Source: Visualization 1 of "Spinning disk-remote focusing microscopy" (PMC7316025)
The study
The authors build a fluorescence microscope that combines spinning disk optical sectioning with remote focusing, so that the focal plane can be changed quickly without moving the sample or the imaging objective, and test it on calibration samples and on larvae of the marine worm Platynereis dumerilii.

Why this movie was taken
It is the live, multiplane test. A larva about 2 days old, injected at the one-cell stage with RNA for the calcium sensor GCaMP6s (grey scale, brighter when calcium rises), is held under a coverslip and imaged around the anterior neural plexus, in anterior view. No stimulus is described. Four of the five recorded planes are shown, 6 µm apart: Z=146 (top left), 140 (bottom left), 134 (top right) and 128 µm (bottom right). Z is the focus drive position; the text is not fully consistent on which end is deeper. Red, blue and green squares are regions chosen for measuring fluorescence. Exposures were 50 ms at 5 frames per second, so each plane is sampled once per second; the printed clock runs from 0 to 49 s. Scale bar 50 µm.

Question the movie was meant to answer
What can be seen of cells and of calcium signal over time at each depth, and does the signal change in the marked regions?

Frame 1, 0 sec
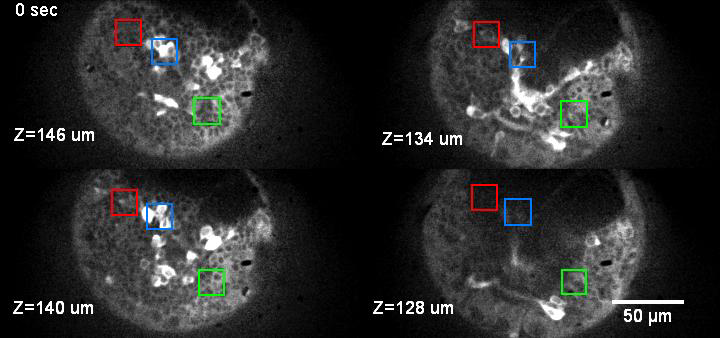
The head of a two-day-old Platynereis larva is packed with differentiating cells around a young brain. In this worm, anterior sensory-neurosecretory neurons send axons inward to a shared plexus, where they signal by synapses and neuropeptides, and some fire without any stimulus. When a neuron depolarises, voltage-gated channels let calcium in; GCaMP6s binds it and brightens, then dims over a second or more as calcium is pumped out. Because the RNA was injected into the egg, nearly every cell should carry the sensor, so the movie asks which cells change calcium spontaneously, and at what depth. Sampling each plane once per second can catch slow transients but not single spikes.

At the start, most cells sit at a dim baseline, their cytoplasm outlining dark nuclei that largely exclude the sensor. A minority are far brighter: clustered somata at Z=146 and 140, including those in the blue region, and at Z=134 thick, branching, process-like strands converging on a bright hub, probably plexus neurites with ring-like somata beside them. At Z=128 only a few somata and thin processes stand out beside a large dark area, perhaps yolk or a cavity. The red and green regions hold dim tissue. One frame cannot separate high calcium from abundant sensor or densely packed membranes and processes; only change over time can.

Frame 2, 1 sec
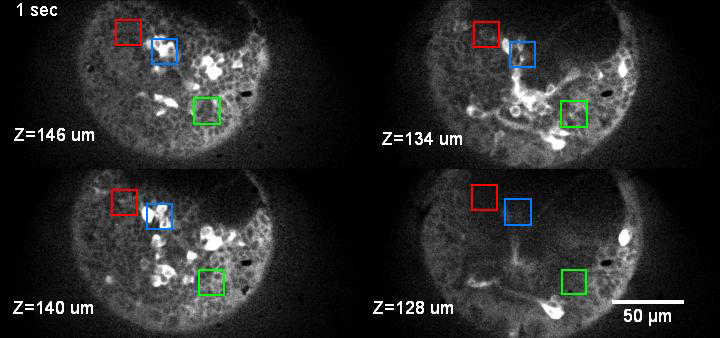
The larva moves one side of its head within this second, most likely because muscle there relaxes after a contraction. At clock 0 the flank on the far side of the green region was drawn in and notched; now it bulges out into a smooth contour at Z=140 and 134, while at Z=146 a shallower notch remains, so relaxation is not finished at every depth. The opposite side and the cells around the blue region barely shift. Platynereis larvae show muscle contractions well before two days [PMC3027123], although their musculature is still immature [PMC5531833], and such a fast, one-sided change fits muscle better than growth or cell rearrangement.

This movement complicates the calcium reading. A very bright soma now sits at that edge at both Z=134 and 128, while the ring-like cells and bright process seen near there at Z=128 are gone and the plexus strand reaching toward that side at Z=134 is shorter and fainter. Tissue sliding through the focal planes probably explains the losses; the edge soma may have slid into view too, or may have raised its calcium with the contraction. The blue-region somata stay bright, and the red and green regions show no clear rise.

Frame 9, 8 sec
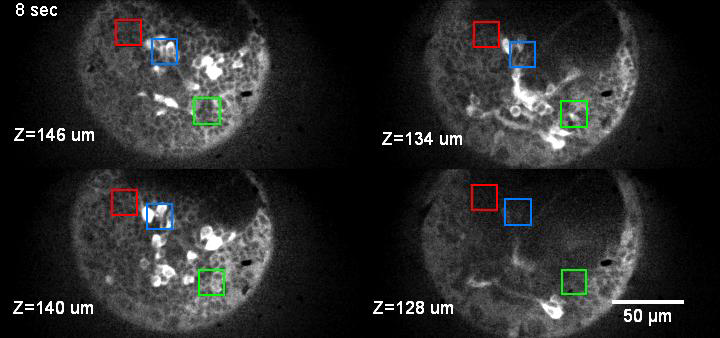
Several cells clear calcium together after the brief movement, while others raise it. The head now holds still apart from the last of the notch filling at Z=146, yet the bright soma at the flank fades at both Z=134 and 128, with a time constant of about 4 to 6 s, nearly reaching its neighbours by 8 s. So slow a fade without movement fits calcium being pumped and exchanged out after a large rise, though that cell's identity is unknown.

Cells far from the flank fade at a similar pace: blue-region somata at Z=146, 140 and 134, where dark nuclei show again, and the faint ring-like cell in the red region at Z=134 and 140. Strands of the plexus at Z=134 also dim. The ordinary tissue around them keeps its brightness or gains slightly, which argues against bleaching. These cells were therefore probably active together around the time of the movement.

In the green region at Z=134 a small spot brightens by 2 to 4 s, with a weaker rise at Z=140, and is slightly dimmer by 8 s. A ring-like soma beside the plexus hub dims, then recovers at about 7 s at both depths, so it probably fires again.

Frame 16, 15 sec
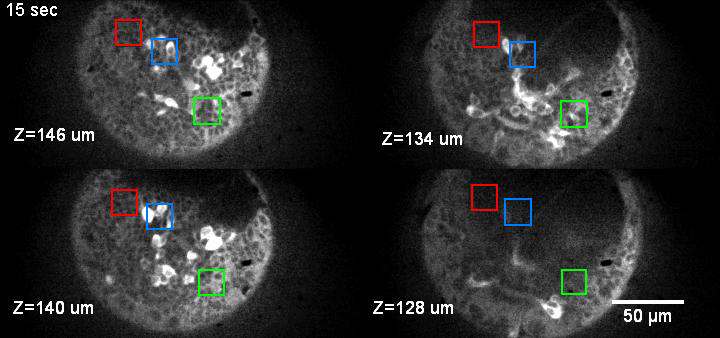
The larva rests through these seven seconds: the head outline holds still, so muscle makes no visible movement, and the marked regions show no new rise. Beside the plexus hub, however, a ring-like soma brightens at about 10 s at both Z=134 and 140, holds for some 3 s and is falling by 15 s, which suggests another short bout of spontaneous firing. A second ring-like soma beside it only dims.

Elsewhere, cells active earlier keep settling. In the blue region at Z=146, one soma dims to its surroundings while its neighbour stays brighter; a soma there at Z=140 nearly reaches baseline; and the bright soma near the far edge at Z=128 shows its dark nucleus more clearly. The decline is gradual, which fits slow calcium clearance, probably by pumps and exchangers. Bleaching is a weak alternative, because the surrounding tissue becomes slightly brighter over the same seconds; the unequal dimming in the blue region also points to cell-specific calcium changes. Display saturation could still hide losses in the brightest cells.

The small spot in the green region at Z=134 persists after its earlier rise, which fits sustained calcium. The red region stays near baseline.

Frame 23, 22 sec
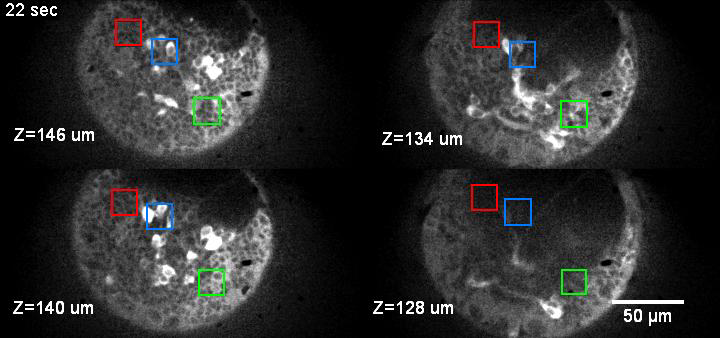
The larva stays at rest, but small calcium changes continue outside the marked regions. The ring-like soma beside the plexus hub clears its calcium at both Z=134 and 140, becoming a faint ring by 21 s. A bright midline structure, traceable from Z=146 down to the hub at Z=134, dips at about 16 to 18 s and recovers by 19 to 20 s at all three depths; since its neighbours do not dip with it and the tissue is still, this is probably a brief pause in activity. At Z=146 a tiny spot at the margin of the dark cavity more than doubles between about 19 and 22 s, perhaps a thin process or a small part of one cell becoming active.

Most clustered somata at Z=146 and 140 stay bright. A single GCaMP6s transient usually decays within seconds, so cells bright for 20 s probably have tonically raised calcium, repeated firing blurred by the slow sensor and one-second sampling, or simply more sensor. A few somata in the cluster nearer the cavity at Z=146 dim while the tissue around them brightens slightly, which favours clearance over bleaching. The red region stays near baseline and the blue-region somata at Z=140 keep their unequal brightness.

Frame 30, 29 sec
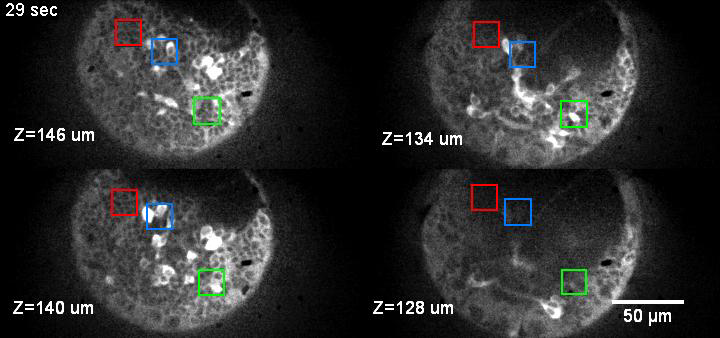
A cell in the green region raises its calcium strongly, the largest rise so far in the marked regions. At both Z=134 and 140 it takes a small step up at about 23 s, then jumps between 26 and 27 s into a compact, soma-sized patch that is still bright at 29 s. A faint match appears below it at Z=128, and Z=146 shows only the slow brightening shared by the surrounding tissue. The head outline and neighbouring cells hold still, so this is unlikely to be tissue sliding into focus.

The simultaneous steps suggest one soma spanning both planes, though two coupled cells are possible. The stepped climb suggests repeated spontaneous firing with calcium entry outpacing clearance, or release from internal stores; the sampling cannot tell them apart.

The ring-like soma beside the plexus hub brightens again at about 24 to 26 s at Z=134 and 140 and is fading by 29 s, roughly 15 s after its previous bout, so it is probably intermittently active. The tiny spot at the cavity margin at Z=146 peaks at about 24 to 25 s and begins to fall. The red region stays at baseline and the blue-region somata stay steady, so these events are local.

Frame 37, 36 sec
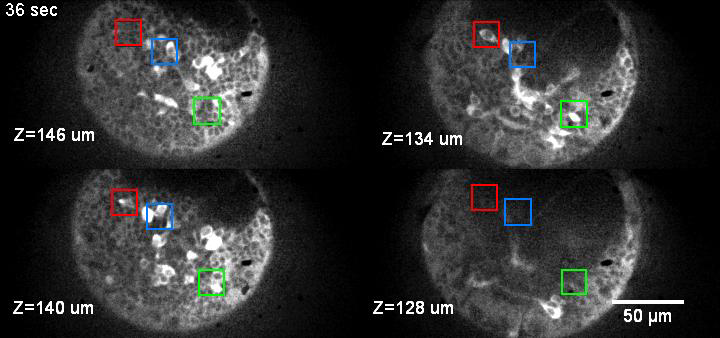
A neuron in the red region now raises its calcium, on the opposite side of the plexus from the green cell, and its signal extends into the plexus. At Z=134 it is at baseline at 32 s, rises from 33 s and peaks at about 35 to 36 s as a soma ringing a dark nucleus; a patch at Z=140 follows the same course, with only faint light at Z=146 and 128, so one soma probably spans the two planes. In the same seconds a thin process leading from the soma brightens, as do the plexus stem beyond it and a strand bending along the hub. This is most simply the cell's own axon, filled by calcium entry as it fires, though other plexus neurites may be active with it. The tissue holds still, which argues against focus drift. The cell that faded here at the start had the same position and process, so it is probably active again after about half a minute of quiet.

The green cell stays bright throughout, suggesting that calcium entry or release keeps pace with clearance, although display saturation could hide changes. The lag of some six to ten seconds between the two cells gives no evidence of a direct connection. The blue-region somata stay steady. A small cell at the edge of the opposite flank from the green cell, at Z=128, slowly brightens.

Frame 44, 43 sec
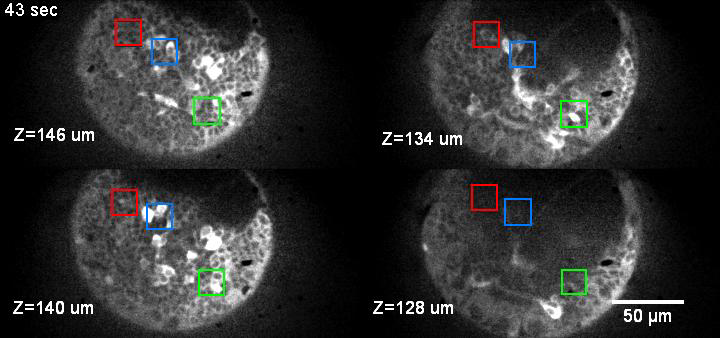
The red-region neuron now clears its calcium while the green-region cell keeps its level high. At Z=134 the red soma dims smoothly from about 37 s, has lost half its rise by about 42 s and is a faint ring at 43 s. Its patch at Z=140 fades in parallel, and the plexus stem and hub strand that brightened with it also dim, which supports one cell with an axon in the plexus. The head holds still, so the cell has not slid out of focus.

Its rise took about three seconds but half its fall takes about six, a typical asymmetry: entry or release is fast, while pumps and exchangers remove calcium slowly. This decay is also slower than the same cell's fade at the start of the movie (a time constant of about 8 to 9 s against 4 to 5 s), so firing probably tapered off rather than stopping at once.

The green cell stays bright at both planes, now for over 15 s, probably through continued entry or release, though saturation may mask a slow decline. In the blue region at Z=146, a soma that had faded to baseline begins to brighten from about 39 s, a renewed calcium rise; its neighbour stays steady. The small edge cell at Z=128 keeps climbing.

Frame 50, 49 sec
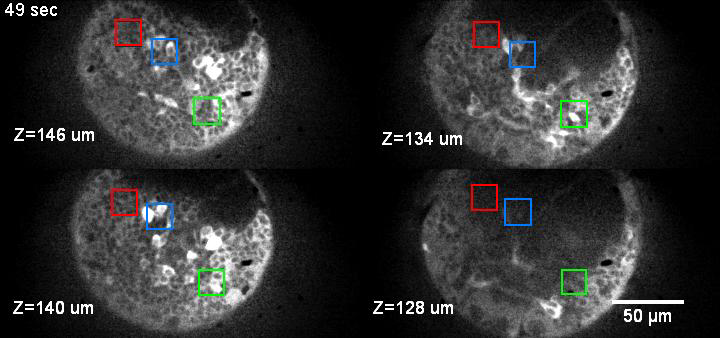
The red-region neuron nearly finishes clearing its calcium, while the green-region cell holds its level high. At Z=134 the faint red ring merges with its neighbours, and its patch at Z=140 sinks towards baseline, closing a rise and fall of about 16 s; the plexus strands dim with it. The green cell has stayed bright at Z=134 and 140 for more than 20 s, which needs continued calcium entry or release, or unusually slow clearance.

In the blue region at Z=146, the soma that began to rise a few seconds ago peaks at about 46 to 47 s and eases slightly, a slow transient in a marked region. A soma in the cluster nearer the cavity at Z=146 also brightens again, and the small edge cell at Z=128, on the flank opposite the green cell, reaches its highest level.

At Z=140 a broad, cell-sized patch between the green cell and the flank brightens faster than before. It has been gaining slowly along with the surrounding flank tissue, so this is an acceleration rather than a new site, and the dark spot beside it stays in place, so no local shift is needed to explain it. The general rise could be a slow calcium increase or a change in light or sensor brightness. The distinct cell events remain local and unsynchronised.

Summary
The larval head contains dim, tightly packed cells with dark nuclei around a plexus where neurites converge; a minority of somata and processes are far brighter. GCaMP6s reports the balance between calcium entry or release and its removal, blurred by the sensor and one-second sampling. Between 0 and 1 s one flank relaxes outward, probably by muscle, finishing a few seconds later at Z=146. A soma there, blue-region somata, the red-region cell and plexus strands then fade together over some 4 to 7 s. The larva rests from then on. A ring-like soma beside the plexus hub brightens at about 7 to 13 s and again at 24 to 26 s. A green-region cell rises modestly at 2 to 4 s, steps up at 23 s, jumps at 26 to 27 s and stays bright to 49 s. A red-region neuron rises from 33 to 36 s together with a process running into the plexus, and is near baseline by 49 s. A blue-region soma at Z=146 brightens again from about 39 to 47 s, and a small edge cell at Z=128 climbs from about 25 s onward. No stimulus is described, and these later events are local and unsynchronised, which fits spontaneous activity. Ordinary tissue slowly brightens by 10 to 20% on average, so bleaching is a poor explanation for the cells that dim.

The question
The movie answers clearly that signal changes in all three marked regions, but only partly what the changes mean. Z=146 and 140 show clustered somata, Z=134 the plexus strands and hub, and Z=128 a few somata and processes beside a dark area. The red region is dim at 22 s, bright at 36 s and nearly dim again at 49 s, at Z=134 and 140. The green region is much brighter at 36 and 49 s than at 0 s at the same depths, with a faint match at Z=128. The blue region dims early at Z=146, 140 and 134 (0, 8, 15 s), then one soma partly recovers at Z=146 (36, 47 s). Cell identity, spiking and absolute calcium remain unknown, and saturation may hide changes in bright cells.

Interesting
First, the red cell's signal rises and falls within about 16 s and spreads along a process into the plexus, whereas the green cell's stays high for over 20 s. The red cell is very probably a plexus neuron; the green one may be a tonically active neurosecretory cell, with low confidence. In other two-day larvae some head neurons fire rhythmically, one with a median cycle of 71 s [PMC5531833], so 49 s may cover less than one cycle. Imaging over many minutes, followed by neuropeptide staining or registration to a connectome, would test this.

Second, cells on both sides of the head, including the red neuron, fade in parallel after the early flank movement. They may have been active with the contraction, or responded to the onset of imaging light, since these larvae have photoreceptors. Displacement could explain cells near the flank but not the distant ones; confidence in shared activity is moderate, in its cause low. Repeating with dark intervals, a calcium-insensitive red reference and blocked muscle would separate these.

Third, the tissue brightens slowly and unevenly, most on the flank beside the green cell, where a patch at Z=140 accelerates in the last seconds. This may be a slow calcium rise from confinement or light, or a change in illumination or sensor brightness. Confidence is low. The same calcium-insensitive reference would distinguish them.

